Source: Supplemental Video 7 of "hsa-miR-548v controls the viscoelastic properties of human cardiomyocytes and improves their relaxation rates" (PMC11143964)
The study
The authors screen human microRNA mimics in cardiomyocytes derived from human induced pluripotent stem cells, then test one of them, hsa-miR-548v, on motion, calcium and stretch responses in single cells and engineered tissues.

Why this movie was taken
It belongs to the disease-model part. The ring is an engineered cardiac tissue, about 400 µm in size according to the paper, made from cardiomyocytes carrying the BRAF T599R mutation (linked to hypertrophic cardiomyopathy) mixed about 3:1 with human fibroblasts and cultured about two weeks in a mold. Single panel, bright field, 10x objective, high-speed camera; no fluorescent marker, no clock and no scale bar. Recordings in the study lasted 10 s; the playback speed of this file is not stated, and many frames are repeats. The caption does not say whether this tissue was transfected, with which microRNA, or at what time point.

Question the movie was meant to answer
Does the ring tissue move over the recording, and if so where, how often, by how much and how fast in each direction?

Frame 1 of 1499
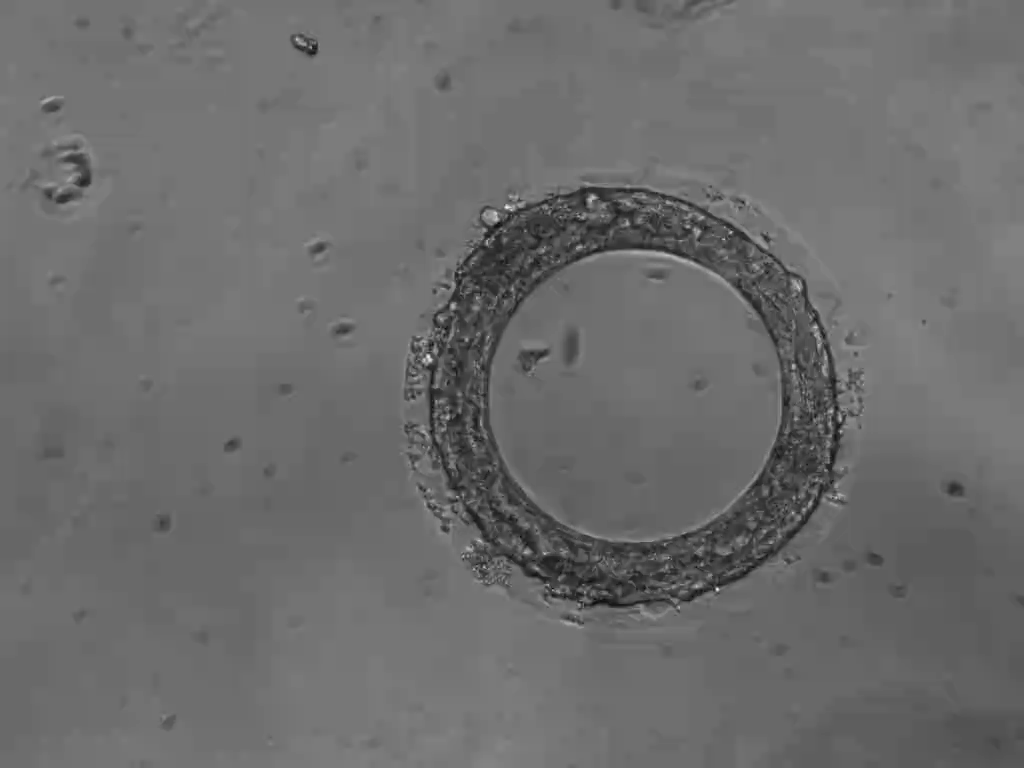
The system is a ring of engineered heart muscle, in which human iPSC-derived cardiomyocytes carrying BRAF T599R are packed together with fibroblasts. In such tissues, fibroblasts typically remodel matrix and compact the cells, while gap junctions let cardiomyocytes fire together. Each action potential admits calcium and triggers more release from the sarcoplasmic reticulum. Calcium binding to troponin then lets myosin pull on actin, and relaxation follows as SERCA and the sodium-calcium exchanger clear the calcium. BRAF T599R is an activating mutation, expected to overdrive RAS/MAPK signalling; engineered tissues carrying it have shown early enlargement, stronger twitches and altered twitch timing (PMC4718533). The recording tests how that machinery performs as tissue shortening and re-lengthening.

Here the cells have formed a continuous, dense band with no break. Its smooth, nearly circular inner edge suggests that it grips a central support. In comparable rings, made with the same 3:1 mix, the support is a soft, transparent hydrogel pillar that the muscle squeezes at each beat (PMC11001295), so shortening could show at the inner edge as well as the outer one. Loose cells and debris lie along a faint arc outside the tissue, probably a thin spread layer or the margin it compacted away from. The wall is uneven, so force and stiffness may vary around it. A single frame cannot show whether the muscle is resting or contracting, and bright field cannot separate the two cell types.

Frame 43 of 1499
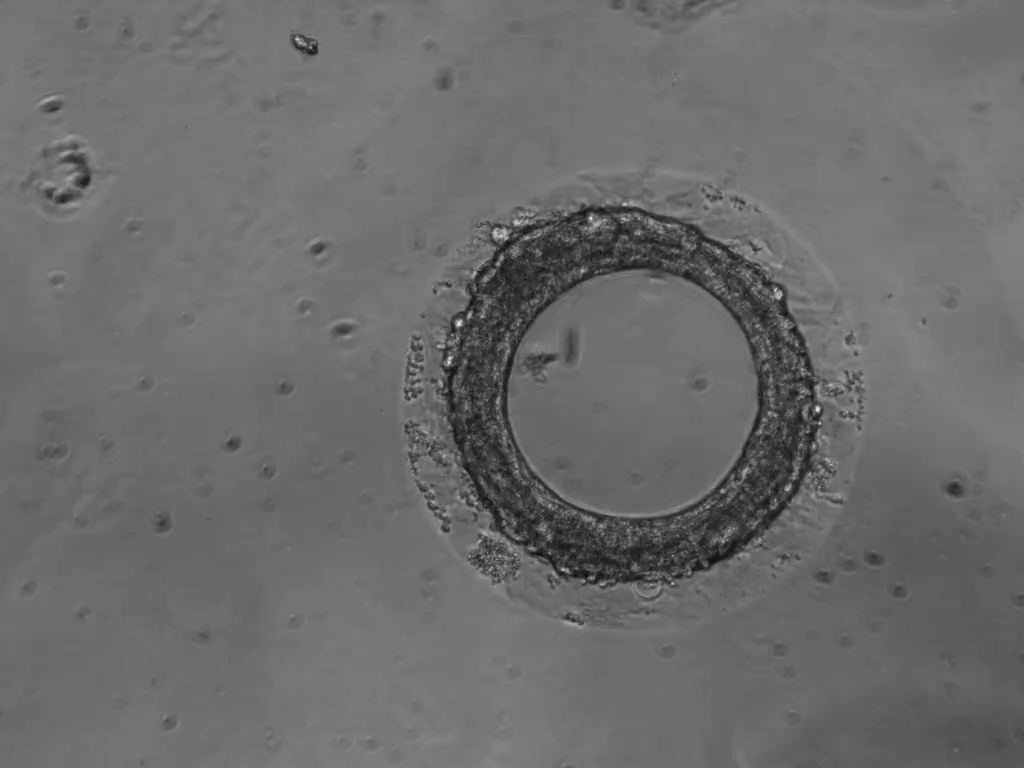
The ring fires its first contraction here. The muscle is still until about frame 27, then its whole circumference shortens together. About three-quarters of the inward movement is done by frame 36, with a smaller further move by frame 43. The opening narrows by about 15–16% and the outer diameter by about 10%, while debris outside the ring stays put, so this is tissue shortening rather than stage drift. All sides move within a few frames, as expected if gap junctions spread excitation quickly and calcium-activated myosin pulls largely around the ring. The side opposite the thinner wall does reach half-shortening about two frames before the thinner side, which could reflect where excitation starts or only uneven stiffness.

Wall width grows by only a few percent, too little to offset the shorter perimeter, so the projected area shrinks by about a tenth. If volume is conserved, the tissue probably thickens in depth, which fits its darker appearance. Surface cells bulge as the perimeter shortens, and fine lines, probably matrix or spread fibroblasts under tension, appear outside. Within the opening, one clump of debris is carried toward the centre by about 40% of the inner edge's travel and blurs, while other specks stay still. The clump probably rides on a soft central support that the muscle squeezes. Relaxation has not begun.

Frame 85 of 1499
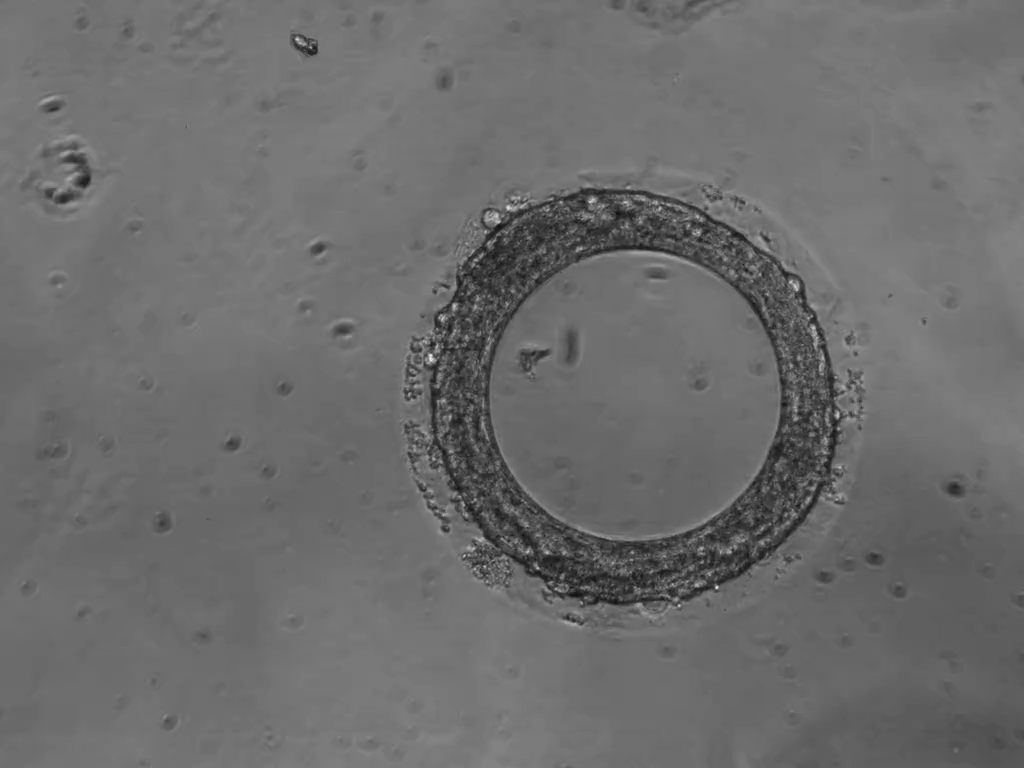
The ring holds its contraction briefly, then relaxes around its whole circumference. It stays near its smallest size through about frame 52 and lengthens slowly at first. Only about half of the re-lengthening is done by frame 71; the fastest stretch falls around frames 70–78, and movement nearly stops by 85. The opening has widened by about 17% from its contracted size, to within about 1% of its starting size. Peak inward speed was about twice the peak outward speed, so re-lengthening is clearly slower.

A slow start followed by a faster release resembles relaxation in isolated myofibrils, where sarcomeres stay at fixed length while crossbridges detach, then a few give way (PMC7932984). Here, calcium is probably falling as SERCA and the sodium-calcium exchanger clear it, letting strain stored in titin, matrix and the squeezed central support re-extend the ring. The smoother surface, the fainter outer lines and the return of the debris clump in the opening fit that unloading. Slow relaxation is common in sarcomere-mutation hypertrophic cardiomyopathy, but BRAF T599R tissues have shown shorter twitches and quicker relaxation than wild type (PMC4718533). Without a control, this beat cannot be called slow or fast for its genotype.

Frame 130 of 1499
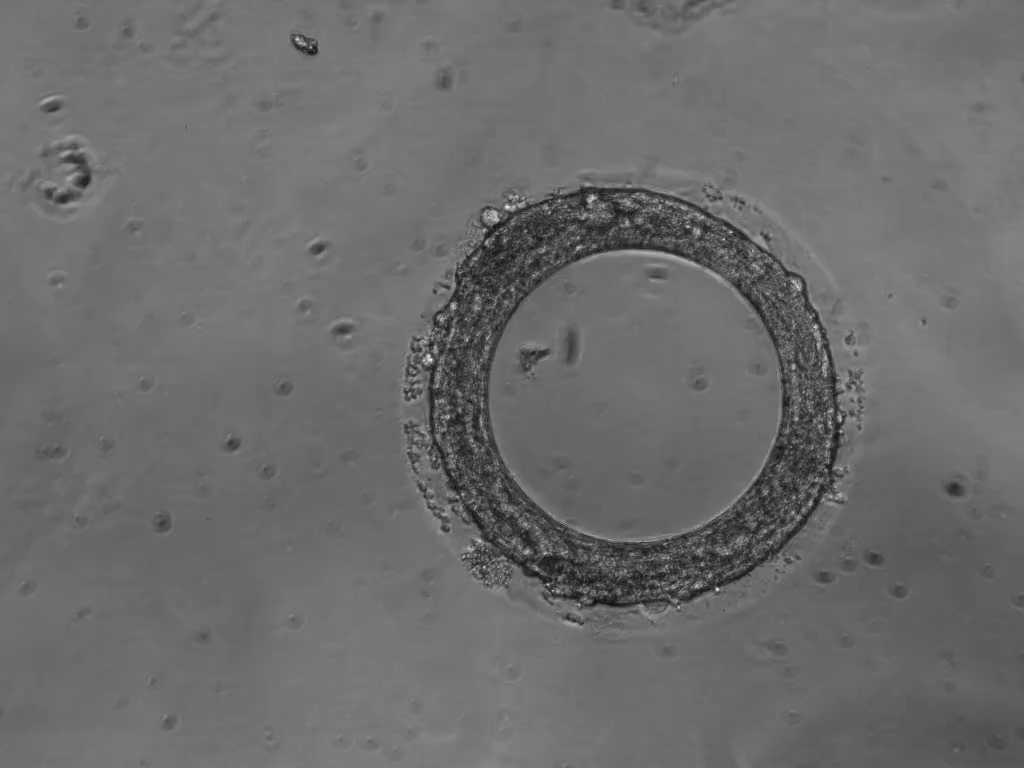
The ring is in diastole: after its first beat, the muscle rests through this whole interval without shortening again. From frame 85 to 130 the opening and outer diameter widen by about 1%, with the slight gain on the opening mainly on the thinner side of the wall. This is probably the tail of relaxation, as the last crossbridges detach and viscous matrix and support settle, though so small a change is near the measurement limit.

No segment twitches on its own and no after-contraction appears, so any calcium leak between beats is too weak or too local to move the tissue. The cardiomyocytes are presumably repolarized, with SERCA having refilled their stores. Whether the next beat comes from spontaneous pacemaker activity, common in iPSC-derived cardiomyocytes and reported in comparable rings (PMC11001295), or from electrical pacing cannot be told here. The rest has lasted at least 45 frames, and onset-to-onset spacing must exceed about 102 frames.

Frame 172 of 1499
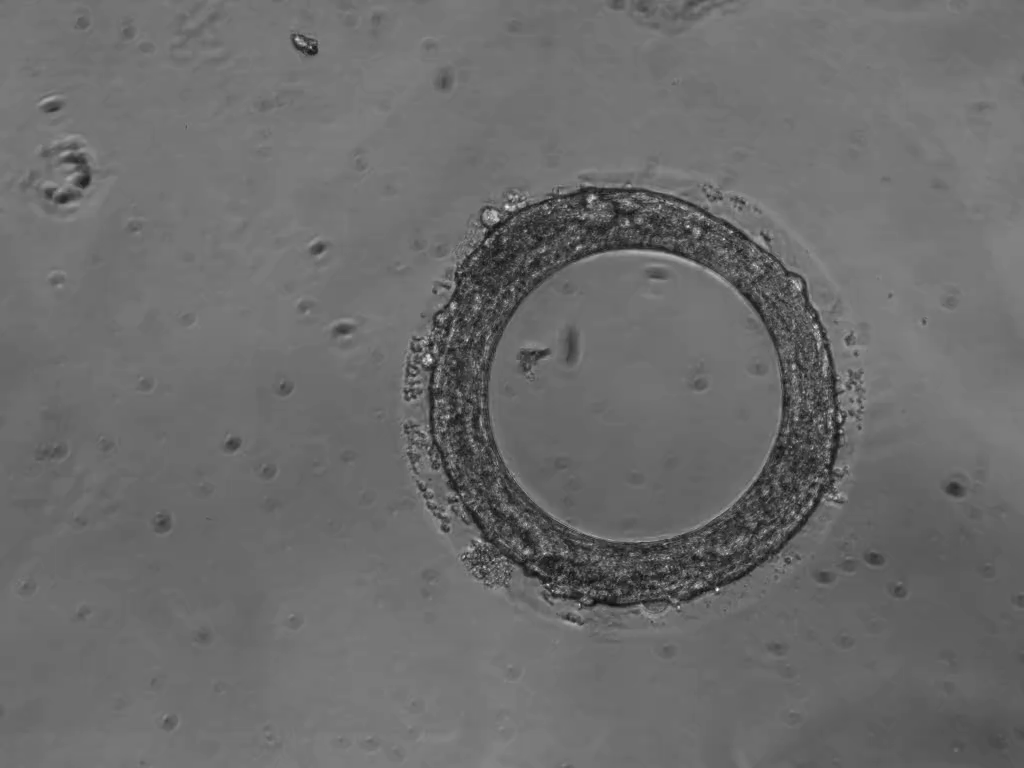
The muscle stays in diastole, with no visible movement anywhere around the ring from frame 130 to 172. The opening and outer edge keep the same size, so the slight late widening has stopped, which fits my reading of it as the tail of relaxation. The resting size is now probably a balance between inward tension from fibroblasts, matrix and any residual crossbridges, and whatever resists it, such as compressed tissue or a yielding support.

The first beat took nearly 60 frames from onset to near-complete relaxation, so another of that length could not have slipped by unseen. Rest has now lasted at least 87 frames, longer than the beat itself, and onset-to-onset spacing must exceed about 144 frames. If the file spans the 10 s recording evenly, that is more than about 0.95 s. Such a pause would leave ample time for calcium removal and store refilling, though neither is visible here.

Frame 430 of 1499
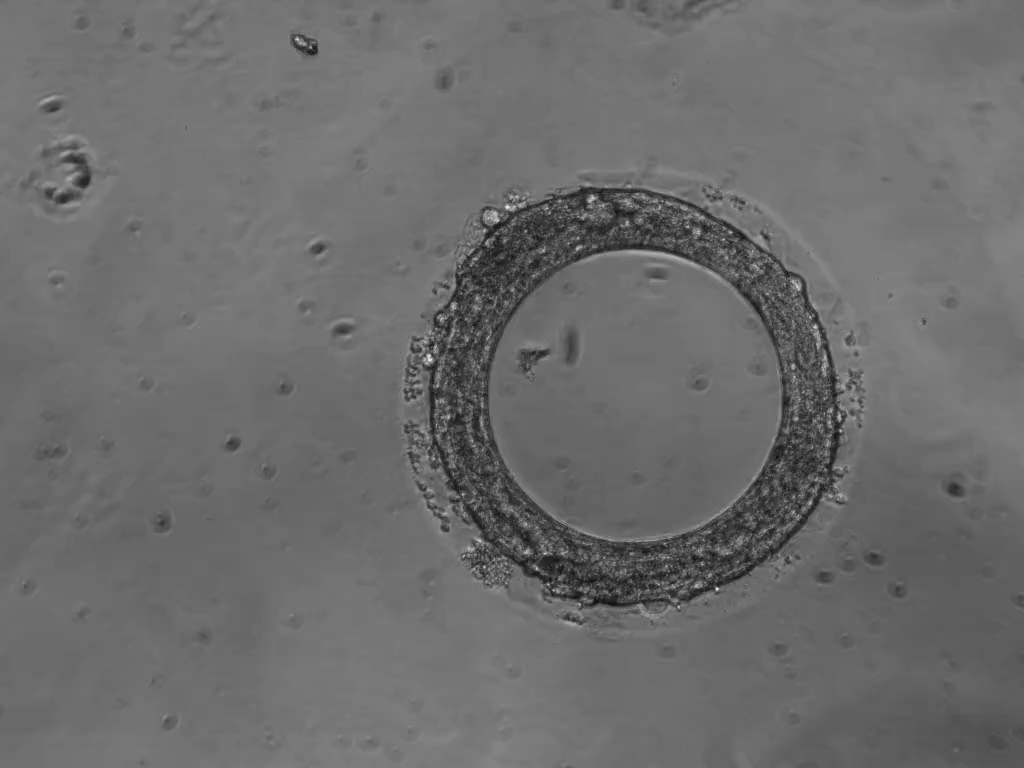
The ring contracts twice in this interval, each time with the same strength and course as the first beat, then returns to the same resting size. The first of these starts near frame 194, peaks near 214 and is almost fully re-lengthened by 254. After a quiet stretch the next starts near 359. By 367 the opening has lost about two-thirds of its eventual narrowing, it peaks near 382 at about 16%, is about three-quarters re-lengthened by 409 and at rest by 430. The whole circumference again shortens together and surface cells bulge, supporting well-coupled excitation.

Matching beats imply that calcium release and crossbridge recruitment recover fully during the pause, probably through complete SR refilling. The unchanged resting size argues against accumulating diastolic tension or damage.

The three onsets so far, near 28, 194 and 359, lie about 165–166 frames apart. On the even 10 s assumption this is about 1.1 s. Two nearly equal intervals suggest a steady rhythm, though whether it is spontaneous or paced remains unresolved.

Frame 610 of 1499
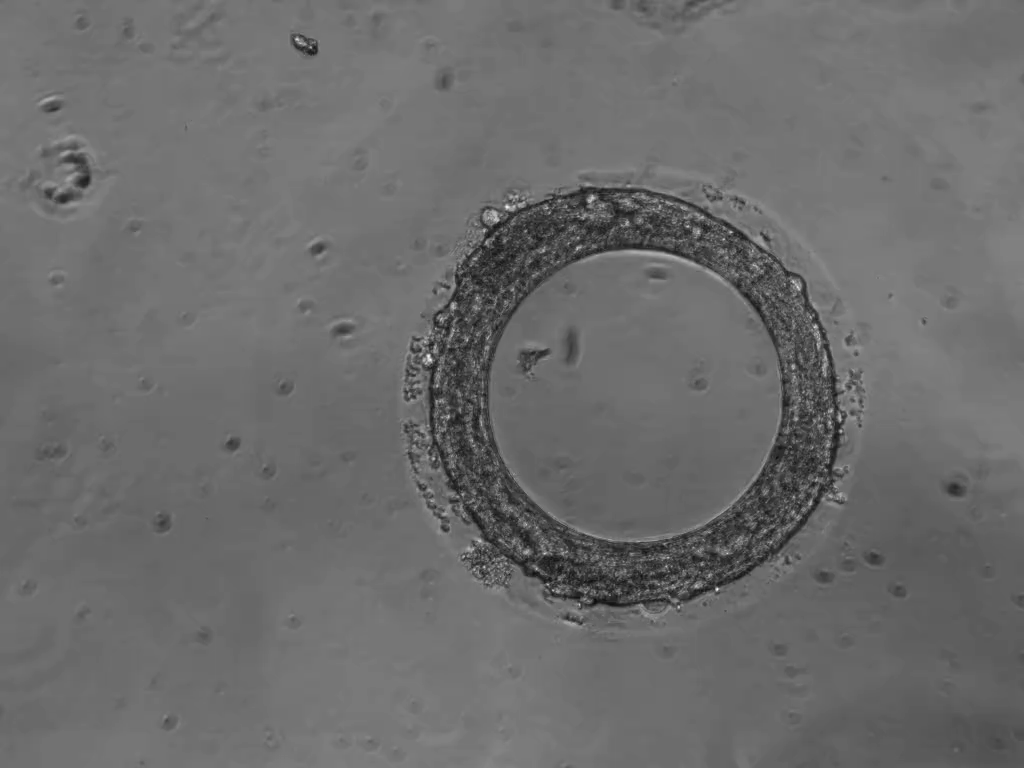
The tissue fires one more full beat between long rests and returns to the same resting size, keeping the rhythm of the earlier beats. The muscle is still from frame 430 to 520, with no twitch in between. It starts to shorten near frame 527 and by 550 the opening is about 16% narrower, matching earlier beats, and the surface cells again bulge around the whole circumference. At 580 it is within about 2% of rest, and by 610 fully re-lengthened.

This onset comes about 168 frames after the last, close to the previous two intervals. On the even 10 s assumption, the ring beats about every 1.1 s. Either a steady spontaneous pacemaker or near-1 Hz stimulation could do this; comparable rings beat regularly on their own (PMC11001295), so regularity alone does not imply stimulation.

Repeated beats of equal depth suggest that each rest is long enough for calcium stores to refill and crossbridges to detach.

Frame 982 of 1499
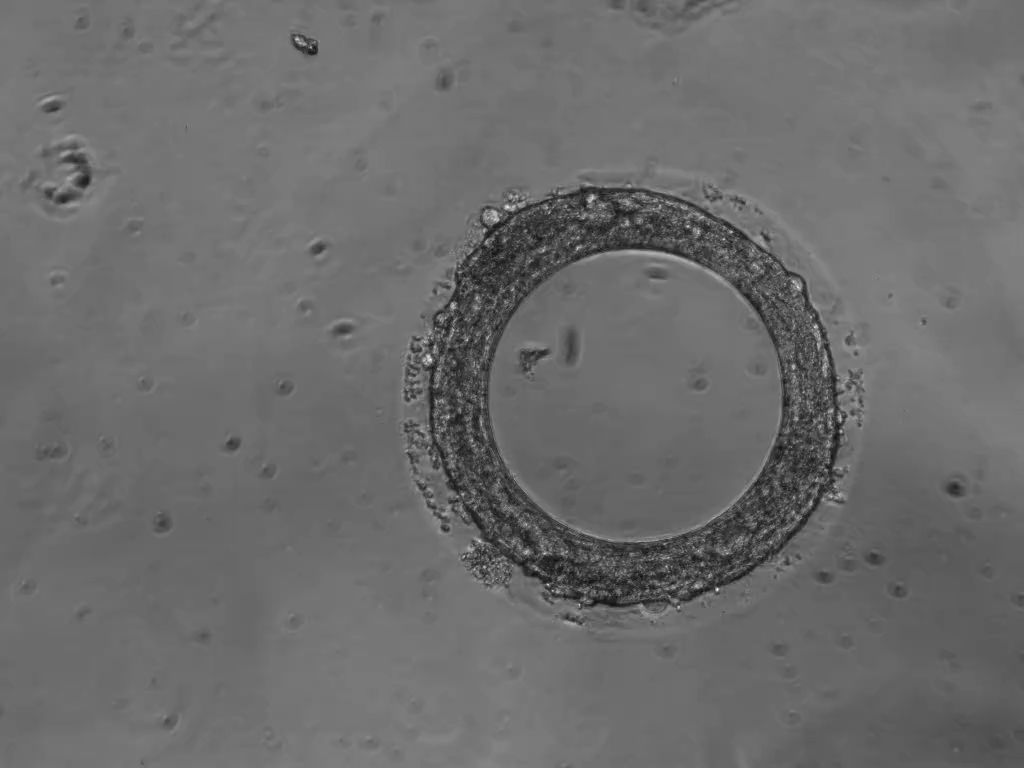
The ring keeps the same rhythm, strength and resting length as before, so this muscle shows no sign of fatigue or stiffening. Two beats occur here. The first starts near frame 693, peaks near 715 and is almost fully re-lengthened by 752; the muscle then rests until about 860. By 877 the whole circumference has shortened again and the opening is about 16% narrower, as in every earlier beat. At 898 it is still about 12% narrower, yet by 919 it is back within 1% of rest and stays there to 982. That repeats the slow-then-fast re-lengthening of the first beat, as if crossbridges hold while calcium falls, then release together.

The two onsets follow the one near 527 by about 166 and 333 frames, so no beat has been skipped. Such regularity suggests one dominant pacemaker region or external stimulation rather than competing foci.

The opening and surface cells return to the same positions as at frame 610, so the deformation is elastic, without lasting slippage or remodelling.

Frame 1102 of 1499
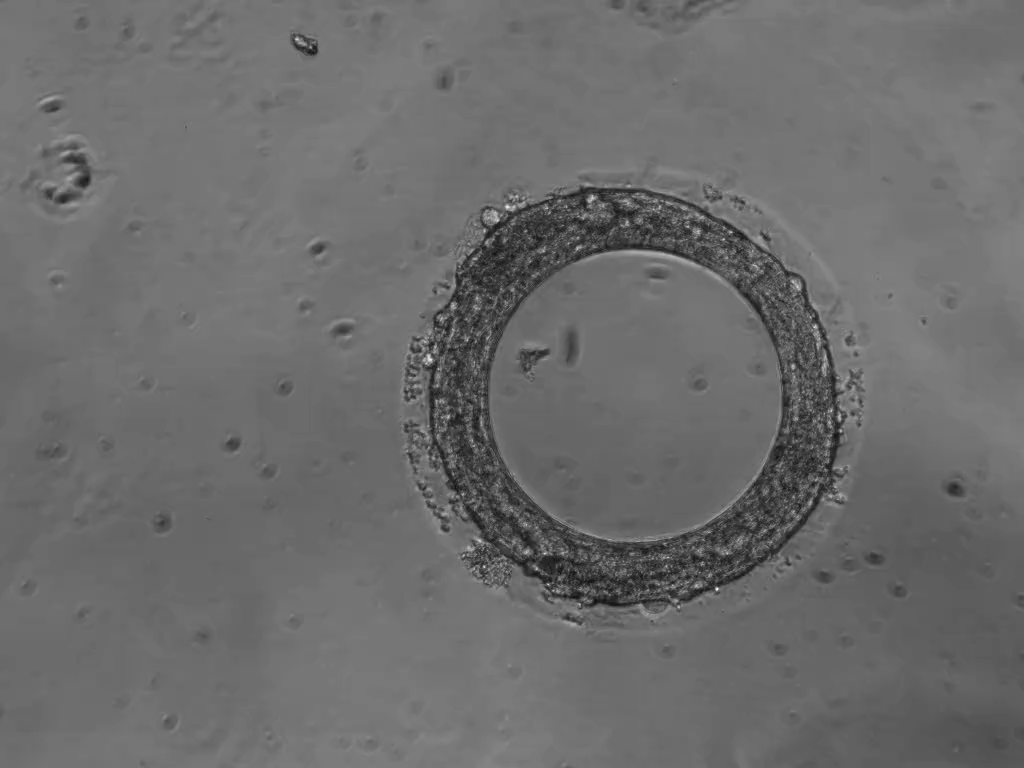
The ring completes another full beat and returns to its resting size, at the usual interval. The muscle can be followed through diastole from frame 982 to 1022 without a twitch. It starts to shorten near 1028, and by 1042 the whole circumference has drawn in, the opening is about 15% narrower and the surface cells bulge. It is smallest near 1048, still about 13% narrower at 1062, within about 2% of rest by 1082, and fully re-lengthened by 1102.

This onset falls about 168 frames after the previous one. On the even 10 s assumption, that is about 0.9 beats per second, with no clear slowing or acceleration. Either one dominant pacemaker or electrical pacing still fits.

A rounded cell cluster just outside the ring is drawn inward about half as far as the nearby muscle edge, opening a gap between them, and returns with relaxation. Smaller cells farther out on the faint arc hardly move. The cluster is therefore probably tethered to the muscle through a thin sheet of cells or matrix that stretches. Most force still seems to be carried within the compact band, where unchanged amplitude implies repeatable calcium cycling.

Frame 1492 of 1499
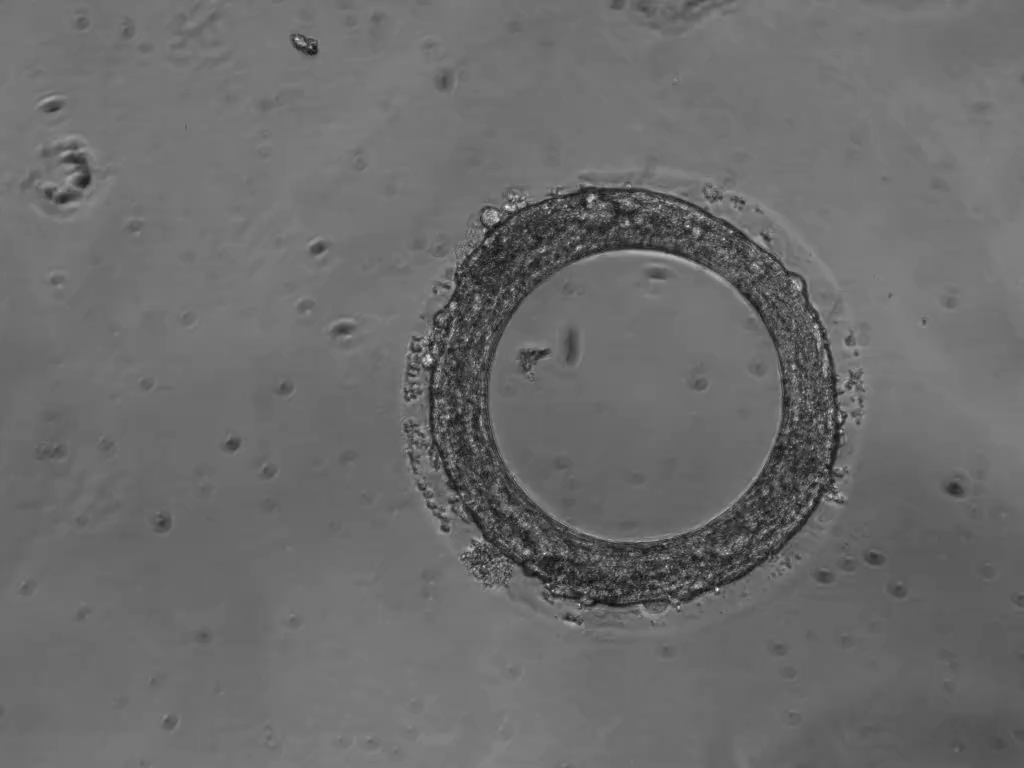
The ring contracts twice more with its usual depth and then relaxes, so the muscle ends the interval in diastole, functioning as it began. The first beat starts near frame 1195, peaks near 1216 and is almost fully re-lengthened by 1254. The muscle then rests, still at 1324 and 1345. At 1366 it is caught early in systole: the opening is only about 4–5% narrower, yet every side has already moved inward. That fits excitation crossing the coupled cardiomyocytes within a few frames. By 1387 the narrowing reaches about 16%; it is about 7% at 1408, and rest returns by 1429.

The onsets near 1195 and 1363 each follow the one before by about 167–168 frames. Nine beats have now occurred on one steady clock, or about 0.9 per second on the even 10 s assumption. Calcium release and removal therefore probably stay balanced from beat to beat. Without a control, neither the BRAF mutation nor any microRNA can be credited with this pattern.

